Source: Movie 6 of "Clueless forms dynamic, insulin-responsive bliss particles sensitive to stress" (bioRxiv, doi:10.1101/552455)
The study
Clu is a ribonucleoprotein that supports mitochondrial function. The authors use live imaging and fixed tissue of Drosophila ovaries to ask how the distribution of Clu inside cells relates to nutrition, insulin signalling and stress.

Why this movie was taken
It tests the effect of insulin on a living follicle. The female carries the GFP trap clueless CA06604, so the single grey channel (white = Clu::GFP) shows Clu. According to the paper, females were raised on standard food without yeast paste and dissected in Schneider's medium without added insulin; insulin-containing medium was added during filming, to a final 200 µg/mL. The view is of germ cells in one follicle, on a spinning disk microscope with 60x magnification. One frame per minute; the printed clock runs from 00:00 to 34:00 (the legend says 45 minutes, but this file has 35 frames). The exact time of insulin addition relative to the clock is not stated. Scale bar 40 µm.

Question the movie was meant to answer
Does the distribution of Clu::GFP in the follicle change after insulin is added, and if so, how, when and where?

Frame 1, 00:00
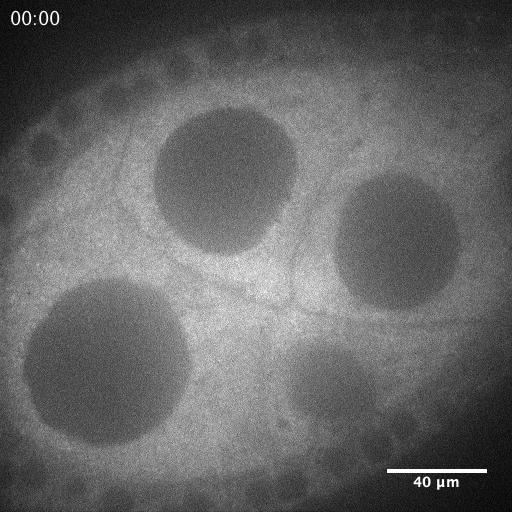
The nurse cells of this follicle are holding Clu dispersed through their cytoplasm, with no distinct particles resolved. These germ cells are sisters of the oocyte, joined to it by ring canals. They copy their genomes repeatedly without dividing, which explains their huge nuclei, and supply the oocyte with RNA, protein and organelles. Clu::GFP fills the cytoplasm as a fine, nearly even haze and is largely excluded from four nurse cell nuclei, one of them cut less centrally. Thin, Clu-poor lines mark where neighbouring nurse cells meet. They also outline cells cut without a nucleus, including a wedge squeezed between the cell with the largest nucleus and the follicle cells. The small nuclei around the rim belong to the somatic follicle cells, whose Clu signal is weaker here. The brighter centre is probably an effect of depth and illumination.

In flies, insulin-like peptides released after feeding act through the insulin receptor and PI3K/Akt to drive follicle growth. Clu binds RNA and ribosomes and associates with mitochondria. In well-fed females it forms cytoplasmic particles, which starvation disperses without lowering Clu levels (PMC12136168). This female had no yeast paste and the medium lacked insulin, so dispersed Clu fits low insulin signalling. Adding insulin asks whether the hormone can reorganise existing Clu without a meal; assembly within minutes would favour redistribution over new Clu synthesis.

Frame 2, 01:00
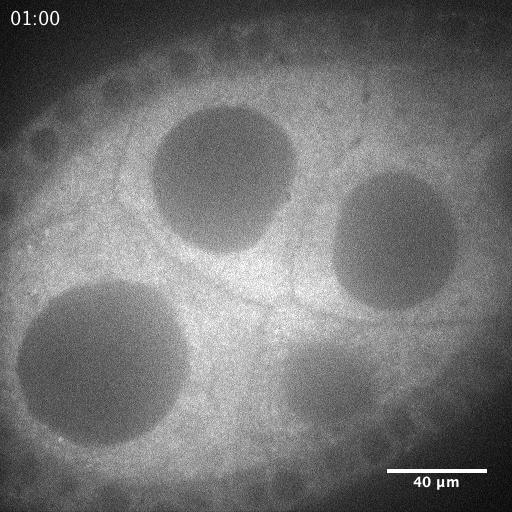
Clu is still overwhelmingly dispersed in the nurse cells, but the first candidate particles may be appearing. A few faint specks of Clu::GFP now stand out from the haze in the nurse cell cytoplasm nearest the follicle's edge, and one sits between the largest nucleus and the follicle cell layer. The cytoplasm deeper between the nuclei remains even. If these specks persist and multiply, they would mean that diffuse Clu is beginning to condense locally. The periphery would be a sensible place to start, since added insulin has to cross the follicle cells before it reaches germ cells, but the time of addition is unknown and so few specks prove nothing yet.

The signal also steps up by about 15% everywhere, in cytoplasm, nuclei and the surroundings alike, so this is an imaging change rather than new Clu. Separately, the nuclear outlines have shifted a little, so the plane has moved slightly, and that could itself have brought existing specks into view.

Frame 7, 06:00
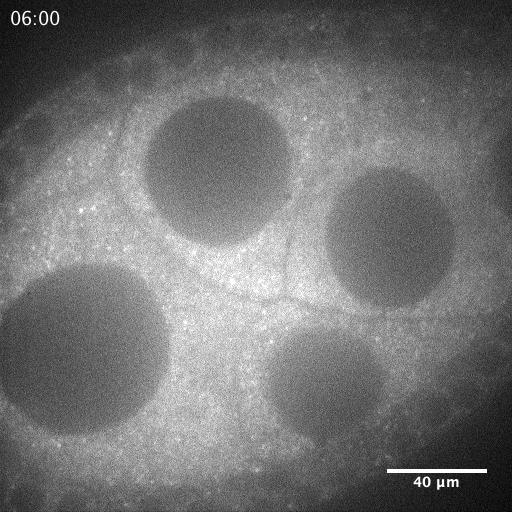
The nurse cells are now gathering part of their dispersed Clu into particles. Only isolated specks of Clu::GFP were present until about 03:00. More appeared from 04:00, and by 06:00 about 80 stand out in this plane, against about a dozen at the start, which supports the tentative reading of the first specks. They are conspicuous between the largest nucleus and the follicle cells, both in that nucleus's own cell and in the wedge of a neighbouring nurse cell there. They are just as dense deep between the nuclei, so the response is not confined to the periphery. One cell lags: around the nucleus farthest from the largest one, the cytoplasm is still almost even. Most Clu remains in the haze, so assembly is at an early stage.

The tissue has drifted and the fourth nucleus is cut closer to its middle, so the plane has changed. That alone would not readily explain a progressive rise across several cells. Insulin has probably been added by now. Total Clu::GFP signal has stayed level since 01:00 while particles multiplied, which favours existing Clu assembling, probably with RNA and partner proteins downstream of the insulin receptor. Elsewhere, insulin-induced assembly fails if ribosomes are stalled (PMC12136168), so active translation may still be needed.

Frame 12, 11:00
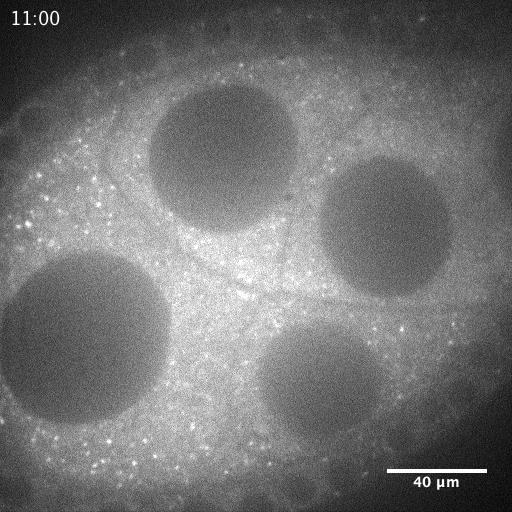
The nurse cells have made about as many Clu particles as this plane will show and are now brightening them. Particles of Clu::GFP in view rise from about 80 at 06:00 to about 155 by 09:00 and then level off to 11:00, while the brightest gain about half again in signal. By 11:00 they stand out sharply in the cytoplasm between the largest nucleus and the follicle cells, and lie near the other nuclei and along the boundaries where nurse cells meet. The cell that lagged at 06:00 is joining in, with its first clear particles near its nucleus. Faint specks also lie in the follicle cell layer from about 07:00, so somatic Clu may be assembling too, unless these are germline particles under a tilted boundary.

Brightening could come from recruitment of diffuse Clu, from fusion of small particles, or from both; most move too far between one-minute frames to follow individually. The haze between particles does not measurably dim, so the particles hold only a small share of the Clu. The build-up over several minutes makes a passing focus effect unlikely and fits sustained insulin signalling, but with no untreated follicle here, insulin's role remains an inference.

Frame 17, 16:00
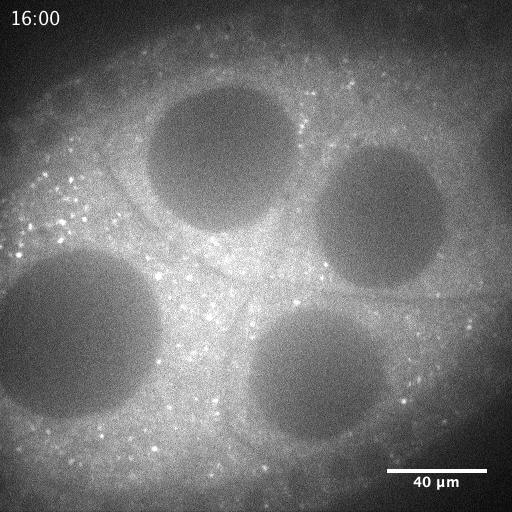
The nurse cells are now consolidating their Clu particles rather than adding new ones. Since 11:00 the number of Clu::GFP particles in view has slipped by about a fifth, mainly through loss of faint specks, while the brightest have kept gaining signal until about 15:00. This fits larger particles growing at the expense of small ones, by fusion or by exchange through the diffuse pool, although small particles may simply have left the plane.

Distinct particles lie deep between the nuclei as well as near the follicle's edge, some close to the nuclei. Deep and peripheral cytoplasm gained bright particles over the same minutes, so the movie gives no sign that insulin's effect spread inward. The response does differ between cells: the one whose nucleus is farthest from the largest nucleus, almost even at 06:00, has carried clear particles since about 11:00 to 12:00, but still fewer than the cell with the largest nucleus. Counts rise and fall between minutes, so particles probably move through the focal plane, perhaps by motor transport or cytoplasmic flow. Substantial Clu remains diffuse, so the conversion is partial.

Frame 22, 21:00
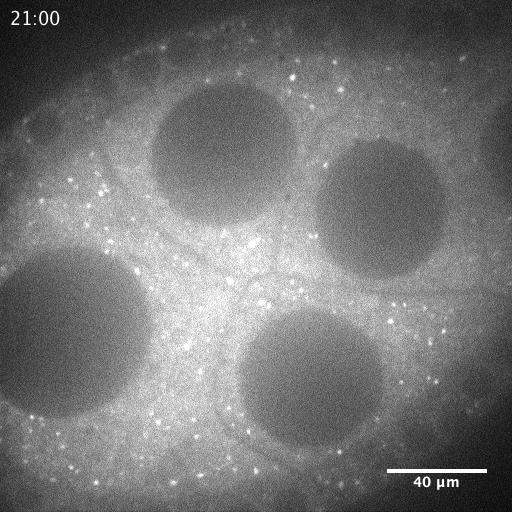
The nurse cells are now maintaining their Clu particles rather than building them up. Clu::GFP particles persist in all four cells in view at every minute, at about the same number as at 16:00, and the brightest have gained no signal since about 15:00. The cytoplasm between the largest nucleus and the follicle cells, the richest region earlier, holds fewer bright particles by 21:00. The nurse cell around the lower nucleus shows more on its outer side, and others lie where the cells meet. Local numbers still rise and fall between frames, so these differences need not mean net loss or gain.

A rough balance is plausible, with Clu joining and leaving particles while they move through the cytoplasm and focal plane. The dispersed pool remains large, perhaps because partners such as RNA are limiting or insulin signalling has reached a steady level. The shift in where particles are richest points to movement of particles and of the plane, not to a lasting regional difference in response.

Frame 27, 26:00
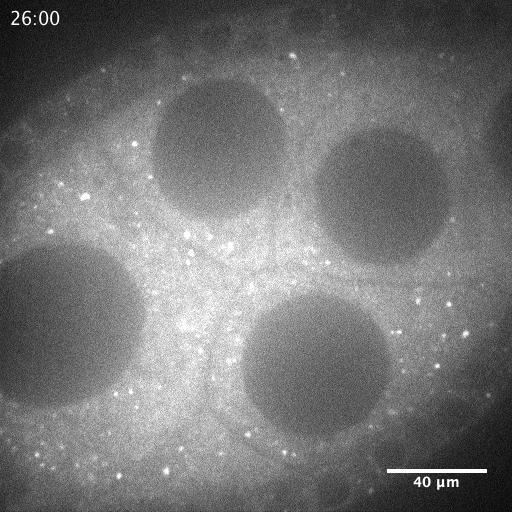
The nurse cells are sustaining their Clu particles, now about 20 minutes after these became widespread, so this is not a brief pulse of assembly. Clu::GFP particles remain at every minute, with no return to the even haze of the start, but fewer are in view: about 90, against about 155 at the peak near 10:00. Those that remain are about as bright as before. Between the largest nucleus and the follicle cells, and along that cell's opposite side, particles are now sparse, but several are large. One is lumpy, as if two or more had met, which supports the consolidation idea. Fusion or clustering is still a guess, because no pair can be followed into contact at one frame per minute.

The thinning is uneven. The cell around the upper nucleus, which is slipping out of the plane, has lost more than half of its particles, while the cell around the lower nucleus, now cut near its middle, keeps its own. A shifting plane therefore explains part of the fall, and merging or slow disassembly could explain the rest. The large dispersed pool persists, still consistent with partial conversion.

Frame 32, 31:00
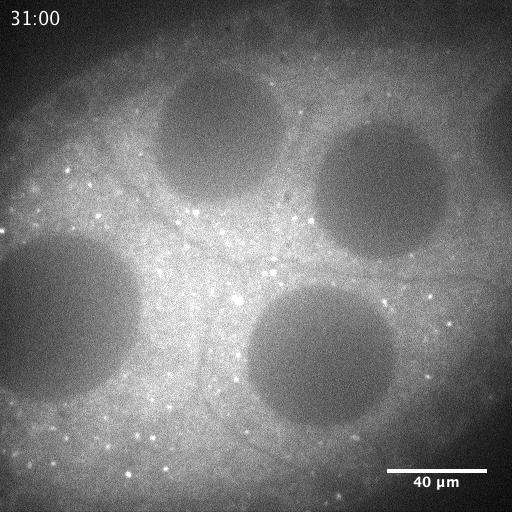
The nurse cells are still holding Clu in particles, with no sign of either another wave of assembly or a return to even haze. Bright Clu::GFP particles are present every minute, always in the cytoplasm and none clearly inside a nucleus. Their positions are reshuffled from one frame to the next, which implies continuing movement, by motors or cytoplasmic flow, rather than a fixed scaffold.

Some of the largest now lie deep between the nuclei: an elongated, lumpy one at 30:00, and a broad one beside the lower nucleus at 31:00. This fits particles meeting or fusing, but no merger can be followed. Fewer bright particles lie outside the lower nucleus than at 26:00. The upper nucleus is cut smaller, however, so a focal shift could explain that without disassembly. The persistent haze suggests that a dispersed pool coexists with the particles, though whether Clu exchanges between them cannot be seen here.

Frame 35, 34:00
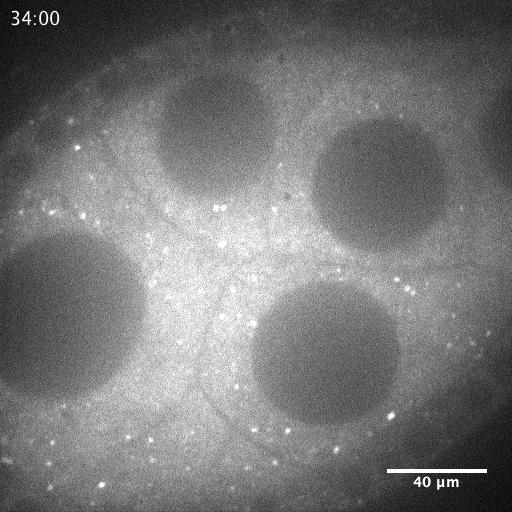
The nurse cells end the recording with Clu still in particles in all four cells, about half an hour after the first ones appeared, so the response outlasts the movie. Particles of Clu::GFP come back around the outer side of the lower nucleus by 34:00, including a bright, elongated one close to the nuclear edge. Their return supports movement through the focal plane, rather than disassembly, as the reason for the lower count there at 31:00. Around the upper nucleus, now leaving the plane, very few remain. Two particles lie side by side beneath that nucleus, but whether they are meeting, separating or merely passing is unresolved.

Over the whole movie, Clu goes from an even haze to widespread particles within minutes. Their number peaks near 10:00 and then falls slowly to about half, while the brightest stay bright and much Clu remains dispersed. Insulin signalling probably drives existing Clu to assemble, perhaps as part of the fed-state growth programme. Without the addition time or an untreated follicle here, causation remains inferred, and mitochondrial effects are not shown.

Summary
Nurse cells make RNA, protein and organelles for the oocyte, and their growth is tied to feeding through insulin signalling. Clu, a ribonucleoprotein that supports mitochondria, began as an even cytoplasmic haze largely excluded from the nuclei (00:00), as expected in germ cells receiving little insulin. A few specks were visible from 01:00, more appeared from 04:00, and by 06:00 small particles dotted three of the four nurse cells whose nuclei are in view. The fourth, whose nucleus lies farthest from the largest one, followed at about 11:00 to 12:00. Particle number in the plane peaked at about 155 by 09:00 to 11:00. The brightest went on gaining signal until about 15:00 and then held it, while the number fell slowly to about half by 34:00, partly because the plane drifted. Much Clu stayed dispersed, and the total signal stayed level from 01:00, which favours condensation of existing Clu over new Clu synthesis, probably downstream of the insulin receptor. In other work, insulin-induced assembly still needs working ribosomes, and particle movement needs microtubules (PMC12136168). Here, particles change position every minute but cannot be tracked at this frame rate.

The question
Yes, the distribution changes: part of the dispersed Clu::GFP gathers into cytoplasmic particles in all four nurse cells. Compare 00:00 (haze) with 06:00 (many small particles), 11:00 (peak number), 16:00 (fewer faint, brighter large ones) and 34:00 (persistence). The first specks lay near the follicle cells, but from about 04:00 deep and peripheral cytoplasm filled together, so an outside-in order is not supported.

The movie answers clearly that Clu redistributes, and partly when and where. It does not by itself show that insulin is the cause: the addition time is not stated, there is no untreated follicle, and the plane drifts. Delay after insulin therefore cannot be measured. Other work strengthens the link: follicles from well-fed females lose Clu particles within 30 minutes in insulin-free medium, and follicles from starved females regain them within 15 minutes of adding insulin (PMC12136168).

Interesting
1. Particles seem to coarsen: after about 11:00 faint ones decline while the brightest brighten, some becoming lumpy or paired (26:00, 30:00, 34:00). This could mean fusion, clustering or growth at the expense of small particles. Moderately sure, because the drifting plane affects counts. Fast z-stacks with tracking would test it, and photobleaching would show whether dispersed Clu exchanges with particles.

2. Sister nurse cells respond unequally in this plane despite sharing cytoplasm through ring canals. The cell with the nucleus farthest from the largest one shows almost no particles near its nucleus until about 11:00, some five minutes after its sisters, although that nucleus stays well cut throughout. Local insulin signalling or partner RNA could differ. Moderate to low confidence from one optical section; whole-follicle volumes with a PI3K activity reporter would help.

3. Specks also appear in the rim where the follicle cells lie, from about 07:00, alongside the germline rise, so somatic cells may respond too. Another follicle of this line in the same study has many Clu particles in its follicle cells, so they can form them. Low confidence, since the specks here could be germline particles at a tilted boundary. A membrane marker, and insulin receptor knockdown separately in germline and follicle cells, would show which cells form particles and whether each needs its own receptor.

